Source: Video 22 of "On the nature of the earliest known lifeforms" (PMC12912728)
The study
The authors convert a Gram-positive bacterium, Exiguobacterium strain-Molly, into a wall-less, protoplast state (called EM-P). They grow it in half-strength tryptic soy broth with 7% Dead Sea Salt at 30 °C, follow its forms over days to months, and compare them with images of Archaean microfossils.

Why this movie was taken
Over months, EM-P biofilms in the salty medium harden into a salt crust. Encrusted cells were then transferred to fresh medium and observed; this movie belongs to that part of the work. It is a single greyscale panel with no stain or fluorescent marker visible; related still images in the paper are described as phase-contrast. Star-shaped ("stellar") salt-encrusted cells and cell clumps are the subject, but nothing in the frames is labelled, so which object is which is not marked. There is no printed clock, and the frame interval and duration are not stated. Scale bar 10 µm.

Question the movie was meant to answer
What do salt-encrusted EM-P cells and the material around them look like in fresh medium, how are they arranged, and does anything move or change during the recording?

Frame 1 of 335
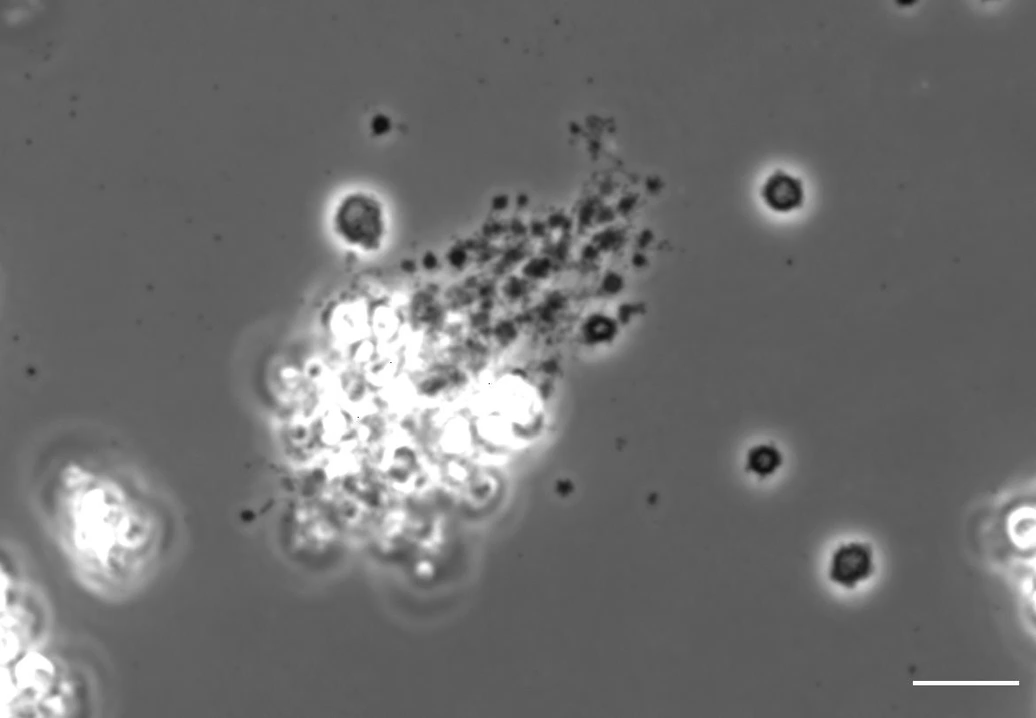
These EM-P cells are Gram-positive bacteria living without a wall, so only a membrane, and whatever has coated it, separates the cytoplasm from the brine. Without peptidoglycan to impose a rod and resist turgor, a protoplast takes a shape set by membrane area, internal volume and external osmolarity. Over months in salty broth, mineral precipitated in and around the biofilm; the transfer to fresh medium tests whether encrusted cells stay locked together, shed their crust, swell or move.

At the start, much of the population is still aggregated. The central clump, roughly 50 µm along its length, has two parts: a thick, highly refractile mass containing round profiles, probably crusted cells, vesicles and mineral piled together, and a thinner apron where dark bodies about 1–2 µm wide sit in a fine granular matrix, probably biofilm remnant. Around it lie solitary bodies about 3–5 µm across with dark, knobbly rims and paler centres; these, and a smaller one with short points, are the best candidates for stellar encrusted cells. A rim of salt grains on a rounded cell would give this outline, but so could a shrunken, crenated membrane. Phase contrast reports optical thickness and refractive index, so it cannot establish mineral composition or viability.

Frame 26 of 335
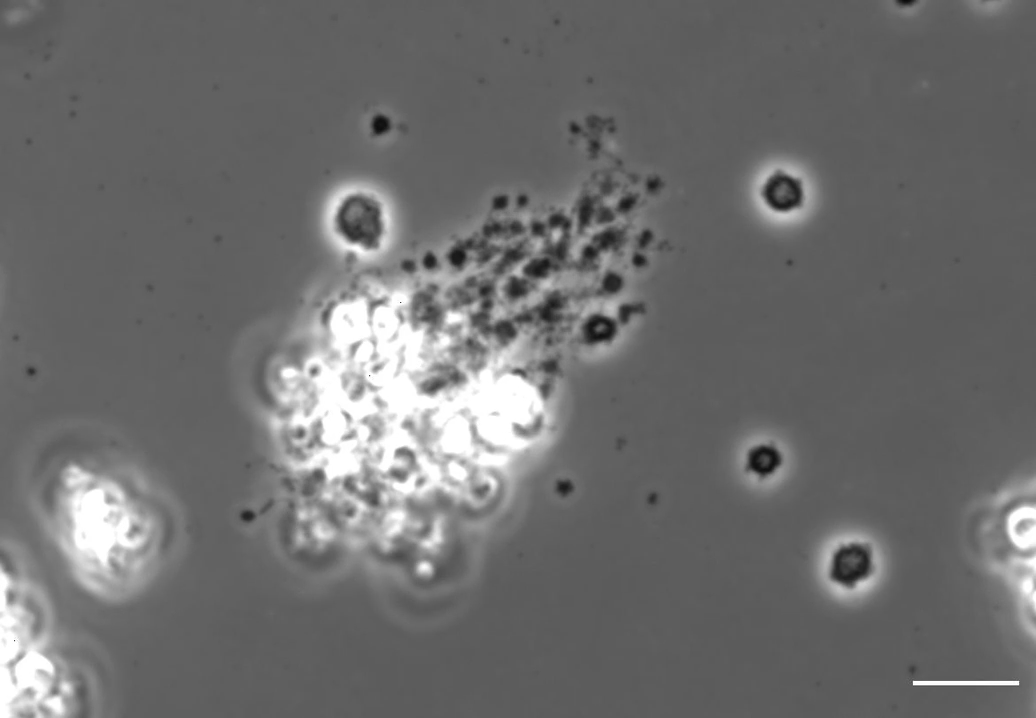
The encrusted EM-P population splits mechanically: the solitary cells are rigidly held, while part of the apron is soft enough to jitter. The knobbly cells and the small star-pointed body stay within about 0.01 µm and keep their outlines; none swims, swells, bursts, divides or sheds its coat. Most apron bodies barely move, but several shift by 0.05–0.2 µm, the most mobile lying just inside a pair of dark bodies that jut from the apron's edge. This fits thermal jitter of bodies elastically caged in biofilm matrix better than cells cemented in salt throughout.

Loose particles differ too. A faint submicron granule out in the medium, beyond the large knobbly cell from the apron, wanders over about 0.3 µm, and another beside the smaller refractile clump moves about 1 µm, while most neighbouring granules stay put, probably stuck to the glass. The medium is therefore fluid.

In earlier work, log-phase EM-P membranes undulated continuously even in cells killed with aldehydes, and lost this after detergent or in isotonic, carbon-rich medium without salt (PMC10963365). Rigid outlines here therefore suggest a coat, adhesion or osmotic balance, and say little about life or death. Steady size argues against rapid water entry. Flecks flickering in the refractile mass are image noise.

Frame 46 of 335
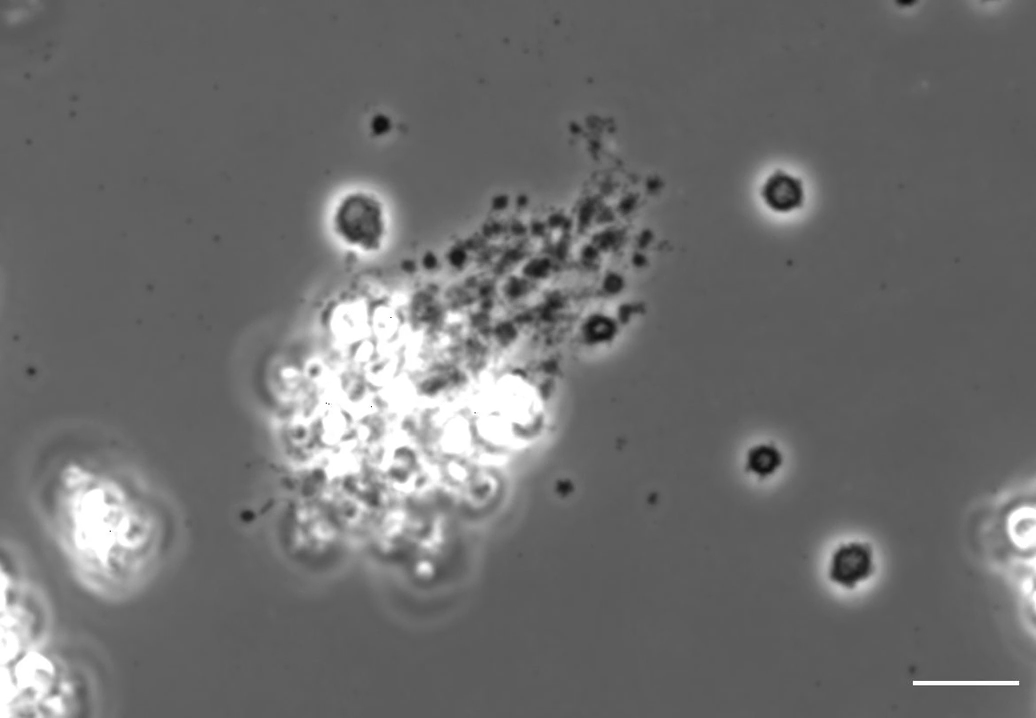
The solitary EM-P cells hold still while softer material around them keeps moving. The knobbly cells and the small star-pointed body beside the clump keep their shape and place to within about 0.01 µm, and no cell swells, lyses or swims. The points of the star-shaped body neither lengthen nor retract, which fits a stiff coat or a fixed, dried-down outline better than a freely fluctuating membrane, although a crenated membrane at osmotic balance would also hold still.

At the far tip of the apron, the knot of granules and the main strand leading to it are fixed, but a fine spur hanging from the knot sways by about 0.2 µm, as a thin fibre anchored at one end would. Inside the apron, the mobile body near the edge pair shifts by a similar amount, and a solid dark body next to the ring-like cell by about 0.1 µm. The faint granule beyond the large knobbly cell also keeps jittering. So the matrix is compliant in places and pinned in others. Crust dissolution, if it is happening, is too slow to see here.

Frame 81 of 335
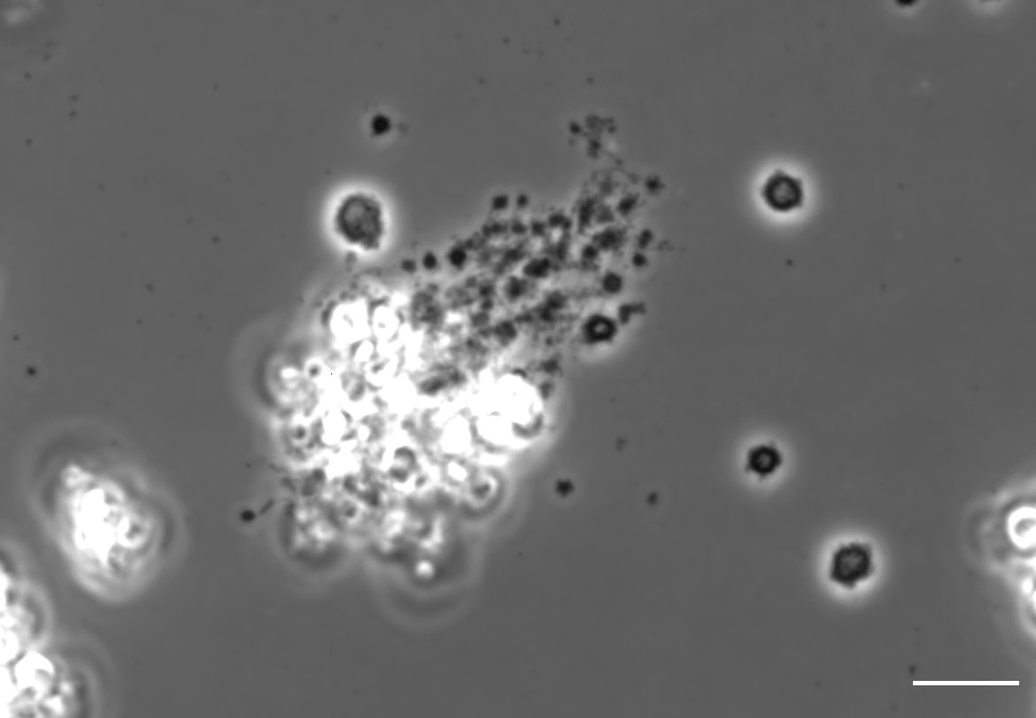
The EM-P clump holds together while parts of its apron keep jittering in place; nothing swims, swells, divides or breaks away. The thick-rimmed, ring-like body at the edge of the apron stays docked to within about 0.01 µm, yet the solid dark body next to it shifts by about 0.1 µm. Neighbours this close would move together in a rigid slab of salt, so each is probably held by its own local contacts: the ring-like body perhaps stuck to the glass, its neighbour caged in softer matrix. The short strand with a terminal granule on the opposite side of the clump neither bends nor retracts.

The solitary knobbly bodies also keep their dark rims and paler centres. A protoplast whose membrane ruptures normally loses contrast as its cytoplasm leaks out, so their constant density argues against lysis during this interval. It does not show that they are alive, because a mineral shell or a dead, fixed-looking remnant would keep its contrast too. Fresh medium has therefore not visibly dissolved the coats or dispersed the matrix so far, though without a known frame interval this sets no useful limit on how slowly that could happen.

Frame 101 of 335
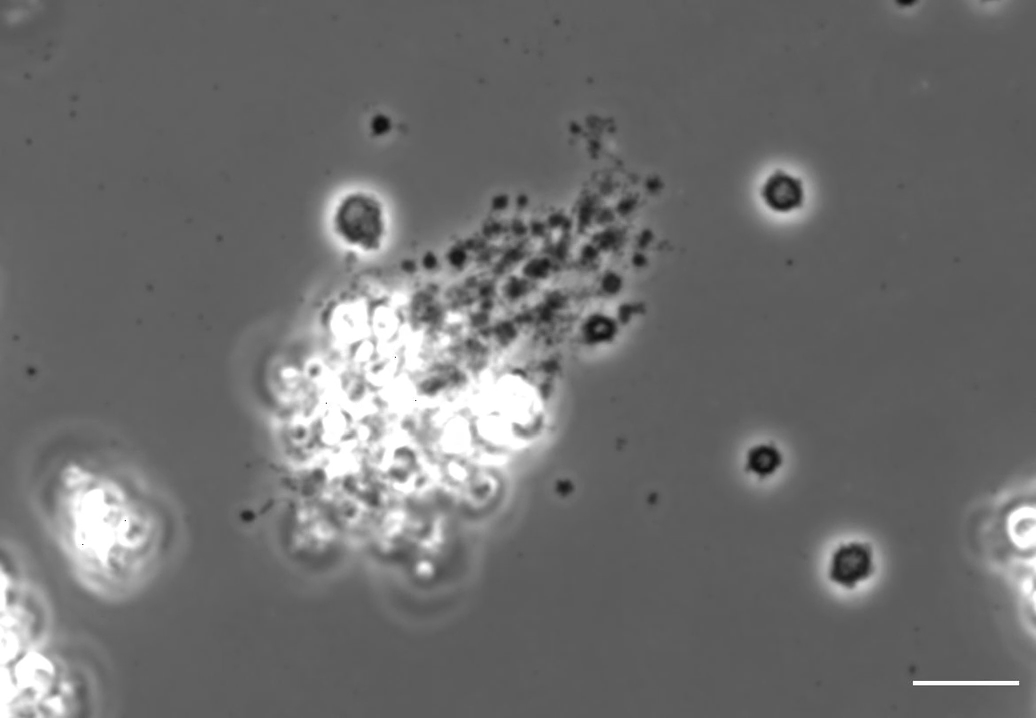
The encrusted EM-P cells stay fixed through this interval while the apron's mobile bodies jitter by up to about 0.1 µm, including some near its far end. The large knobbly cell beside the clump, the ring-like body docked on the apron and the small star-pointed body all keep their outlines and orientation, and the round profiles in the refractile mass neither swell nor separate.

That the isolated cells do not rotate is informative: their irregular rims would make even slight turning visible. They are therefore probably resting on or stuck to the glass. None shows directed movement.

The faint submicron granule in the medium, on the far side of the large knobbly cell from the apron, ends about 0.35 µm from where it began the interval. It moves about 0.2 µm from one distinct image to the next yet gains no distance over many, as a tethered particle in fluid would. The recording is therefore long enough for Brownian motion to show, and the stillness of the cells is not simply a very short exposure to observation. This motion is not evidence of living motility.

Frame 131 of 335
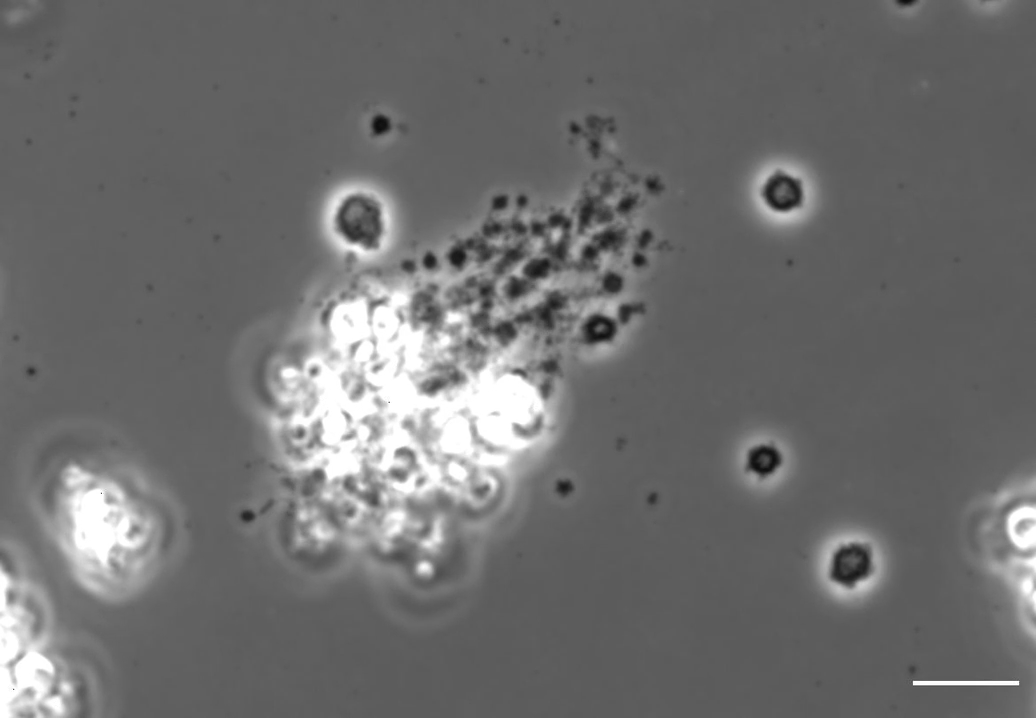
The encrusted EM-P cells stay locked in place, and the clump stays whole while bodies in its apron jitter: no cell swims, swells, lyses, divides or sheds its coat. The round profiles within the refractile mass largely keep their arrangement. In the apron's middle and far part, about a fifth of the bodies end 0.05–0.14 µm from where they were, but those next to the refractile mass hardly move. The matrix thus probably stiffens toward the thick mass, through closer packing or more mineral. No steady increase in jitter suggests that it has softened in the fresh medium.

The faint submicron granule beyond the large knobbly cell again shifts, by about 0.3 µm, and the one beside the smaller refractile clump by nearly 1 µm, while fixed granules and the solitary cells hold position. Motion confined to particular particles rules out stage drift or bulk flow and fits restricted Brownian motion. Displacements this small and undirected give no evidence of swimming, and they do not show whether a granule is a cell fragment, a vesicle or mineral.

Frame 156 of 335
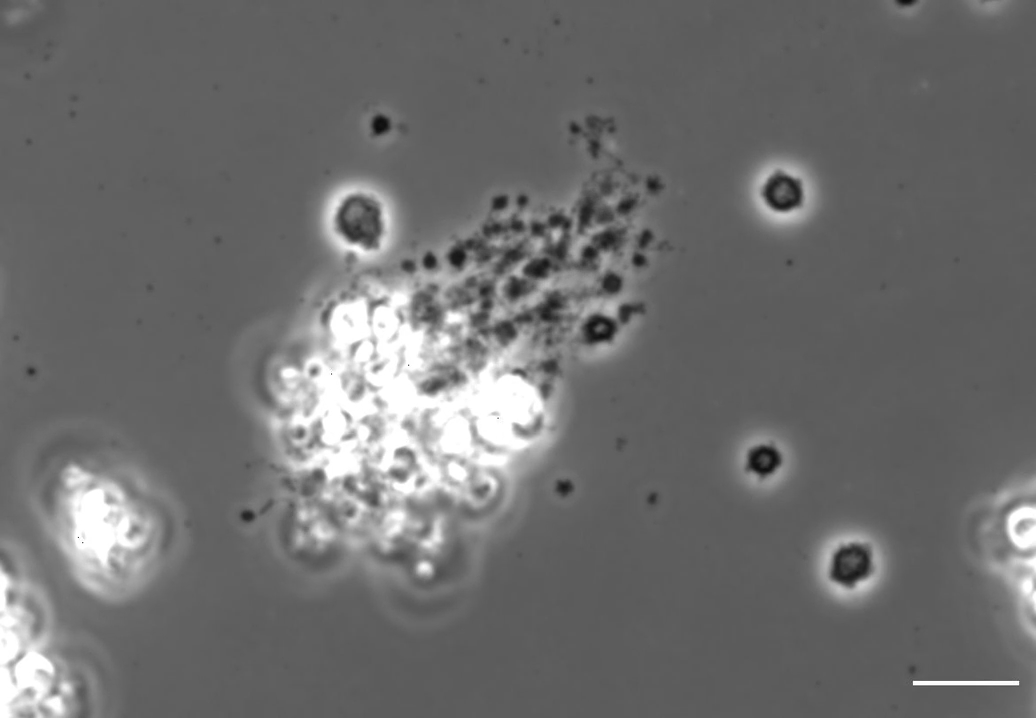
One body in the apron changes its resting place, the largest shift there so far. The mobile dark body just inside the edge pair moves about 0.3 µm toward the medium and comes into sharper focus, so it has probably also moved in depth, leaving a clearer gap behind it. It stays joined to the clump and no cell is released. A body slipping between two positions allowed by a soft matrix would look like this; local yielding of a contact is also possible, and the movement alone does not show a living cell.

The solitary EM-P cells do not change: none swims, swells, lyses, divides or loses its coat. The small star-pointed body holds the same points at the same angles, so it neither rounds up, as a crenated membrane would if water entered, nor turns. That favours a rigid coat or a cell already at osmotic balance, without choosing between them.

The faint granule beyond the large knobbly cell again shifts by about 0.25 µm with no sustained direction, as expected of a tethered particle rather than a freely diffusing one.

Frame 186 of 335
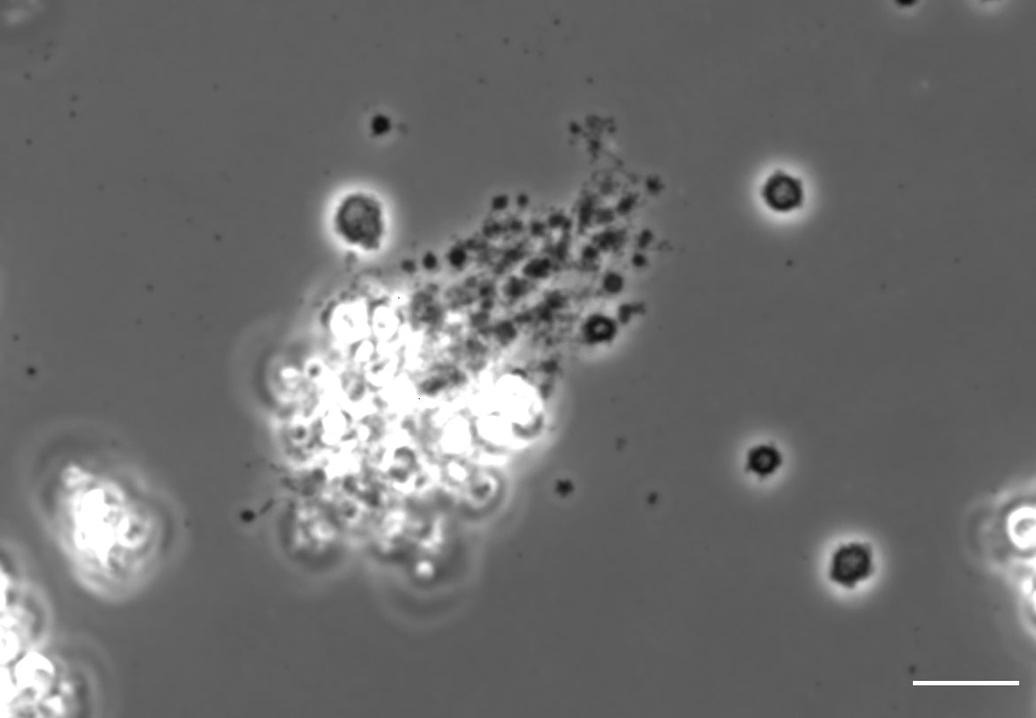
The apron body that had moved toward the medium stays in its new, sharper position, so its shift was a lasting change of place over this interval and not a momentary flicker. The row of dark bodies along the apron's edge hardly moves where it meets the refractile mass, so this junction has neither loosened nor spread; farther out, about ten bodies shift by 0.05–0.13 µm. No EM-P cell swims, swells, lyses, divides or loses its coat.

The ring-like body docked on the apron keeps the same dark rim and pale centre as the solitary knobbly cells. It is probably the same kind of coated cell, which would mean such cells occur both attached to the matrix and free of it, though no cell is seen detaching here.

The faint granule beyond the large knobbly cell keeps moving, ending about 0.2 µm from its earlier place after ranging over about 0.35 µm, while equally faint neighbours hold still. This supports restricted Brownian motion. The stillness of the cells remains uninformative about viability.

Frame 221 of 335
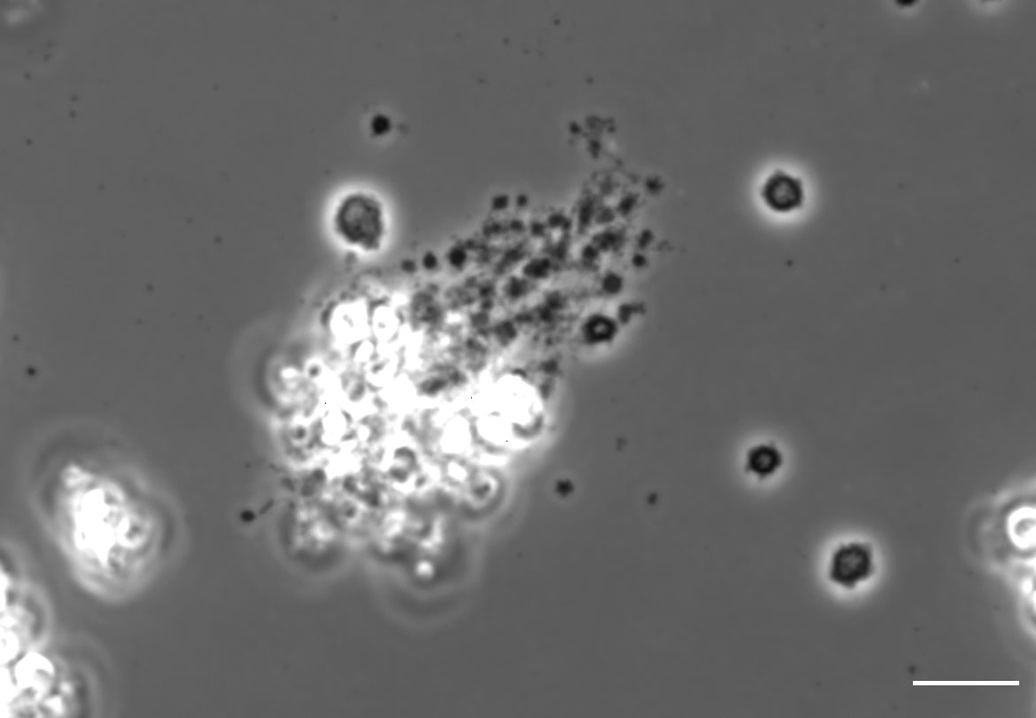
The encrusted EM-P cells again stay put while parts of the apron jitter about fixed places: no cell swims, swells, lyses, divides or loses its coat, and the small star-pointed body and the knobbly solitary cells keep their outlines and orientation. The apron body displaced toward the medium remains there.

The defocused round profiles at the margin of the refractile mass, opposite the apron, add one point. They probably sit above or below the focal plane, yet their surrounding diffraction rings keep the same size and spacing, so the profiles show no detectable movement in depth. Attachment to the glass alone would hold only the lowest layer, so crust, matrix or close packing probably also binds them to one another. The margin is not solid throughout: a small dark granule among the bright profiles there changes position by about half a micron, so some spaces are still fluid.

The separate refractile clump nearby is static, although the faint granule beside it moves by about 0.7 µm. Neither aggregate visibly disperses in fresh medium, and this does not distinguish dormant cells from dead, mineral-coated remains.

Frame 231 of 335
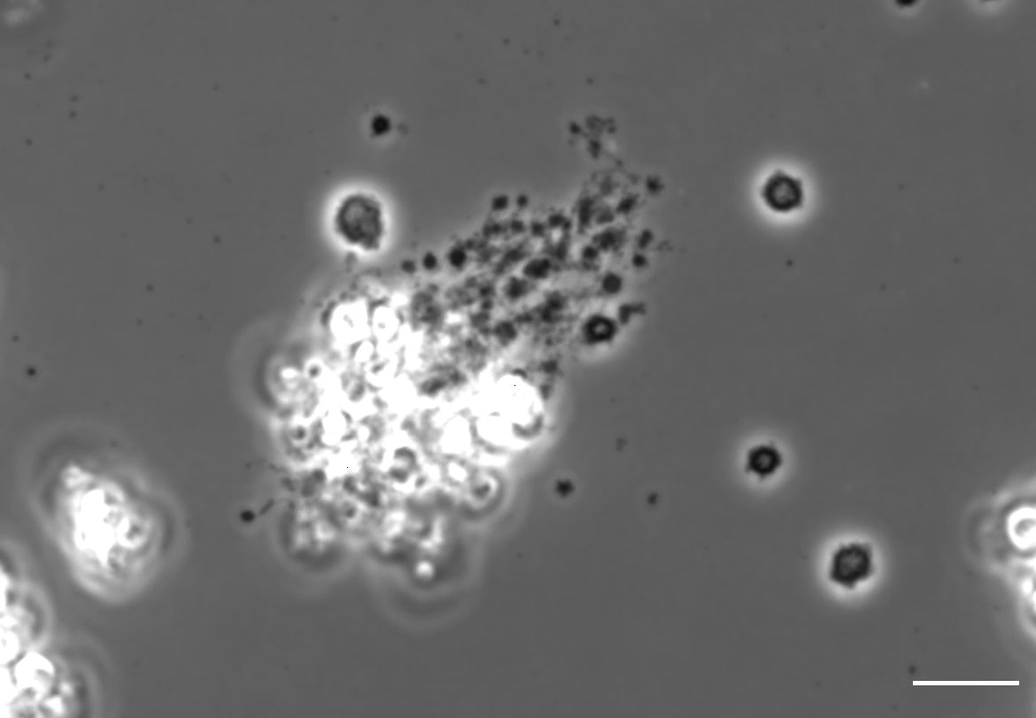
The encrusted EM-P cells do not visibly change over this short interval: none swims, swells, lyses, divides or loses its coat. The small star-pointed body and the ring-like body docked on the apron hold still to within about 0.01 µm, and the round profiles in the refractile mass keep their outlines, so whatever binds the aggregate still holds in fresh medium. Several apron bodies shift by up to about 0.1 µm, and the one displaced toward the medium stays out.

The faint granule beyond the large knobbly cell is displaced by about 0.15 µm while the nearby cells and still granules stay put. Weak, confined Brownian motion continues even over so few frames. It does not imply active motility, and the stillness of the cells does not tell dormant ones from dead, mineral-coated remains.

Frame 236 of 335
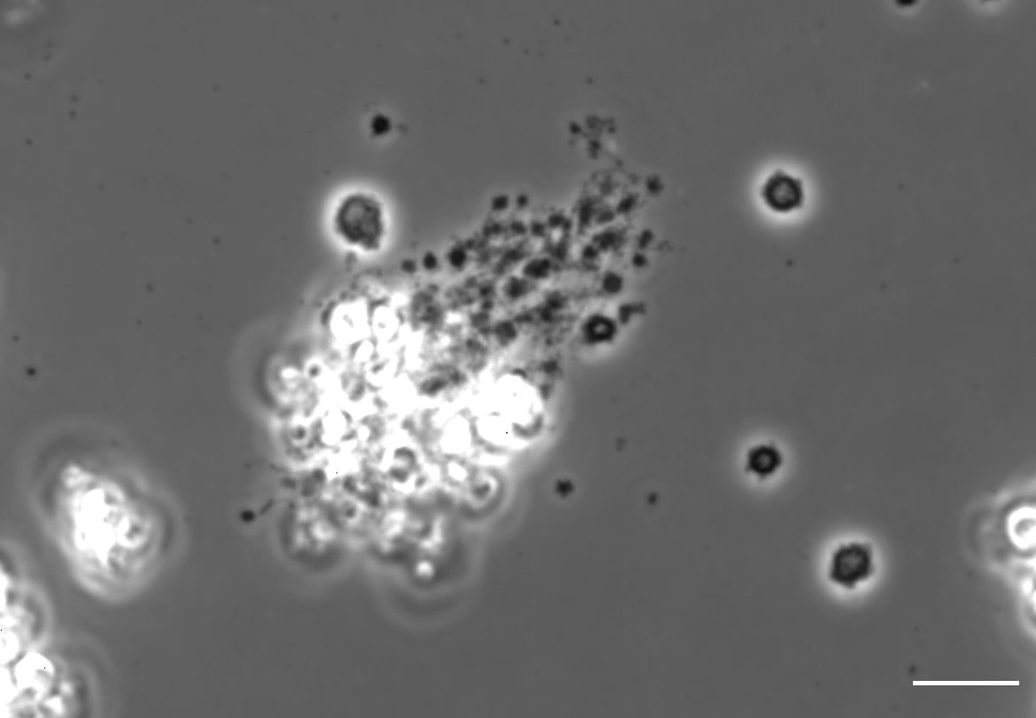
The EM-P cells stay still over these five frames, but the displaced apron body swings about 0.2 µm back toward the clump. It is therefore not fixed in its outer position, which fits a body rocking in compliant matrix better than one that had broken a bond and re-adhered. No cell swims, swells, lyses, divides or loses its coat; the small star-pointed body keeps its points and the ring-like cell stays docked on the apron. The faint granule beyond the large knobbly cell moves by about 0.15 µm, within its usual range.

The large refractile bodies where the thick mass meets the apron keep their outlines and contacts. If these are vesicles, no fusion or collapse changes their borders; their saturated interiors cannot be followed. The pinpoint specks that appear to jump across them are image noise, so they are not evidence of granules moving inside a fluid-filled cell. A rigid crust, tight packing or simple osmotic balance could each explain the stable outlines, and so brief an interval cannot separate them or reveal viability.

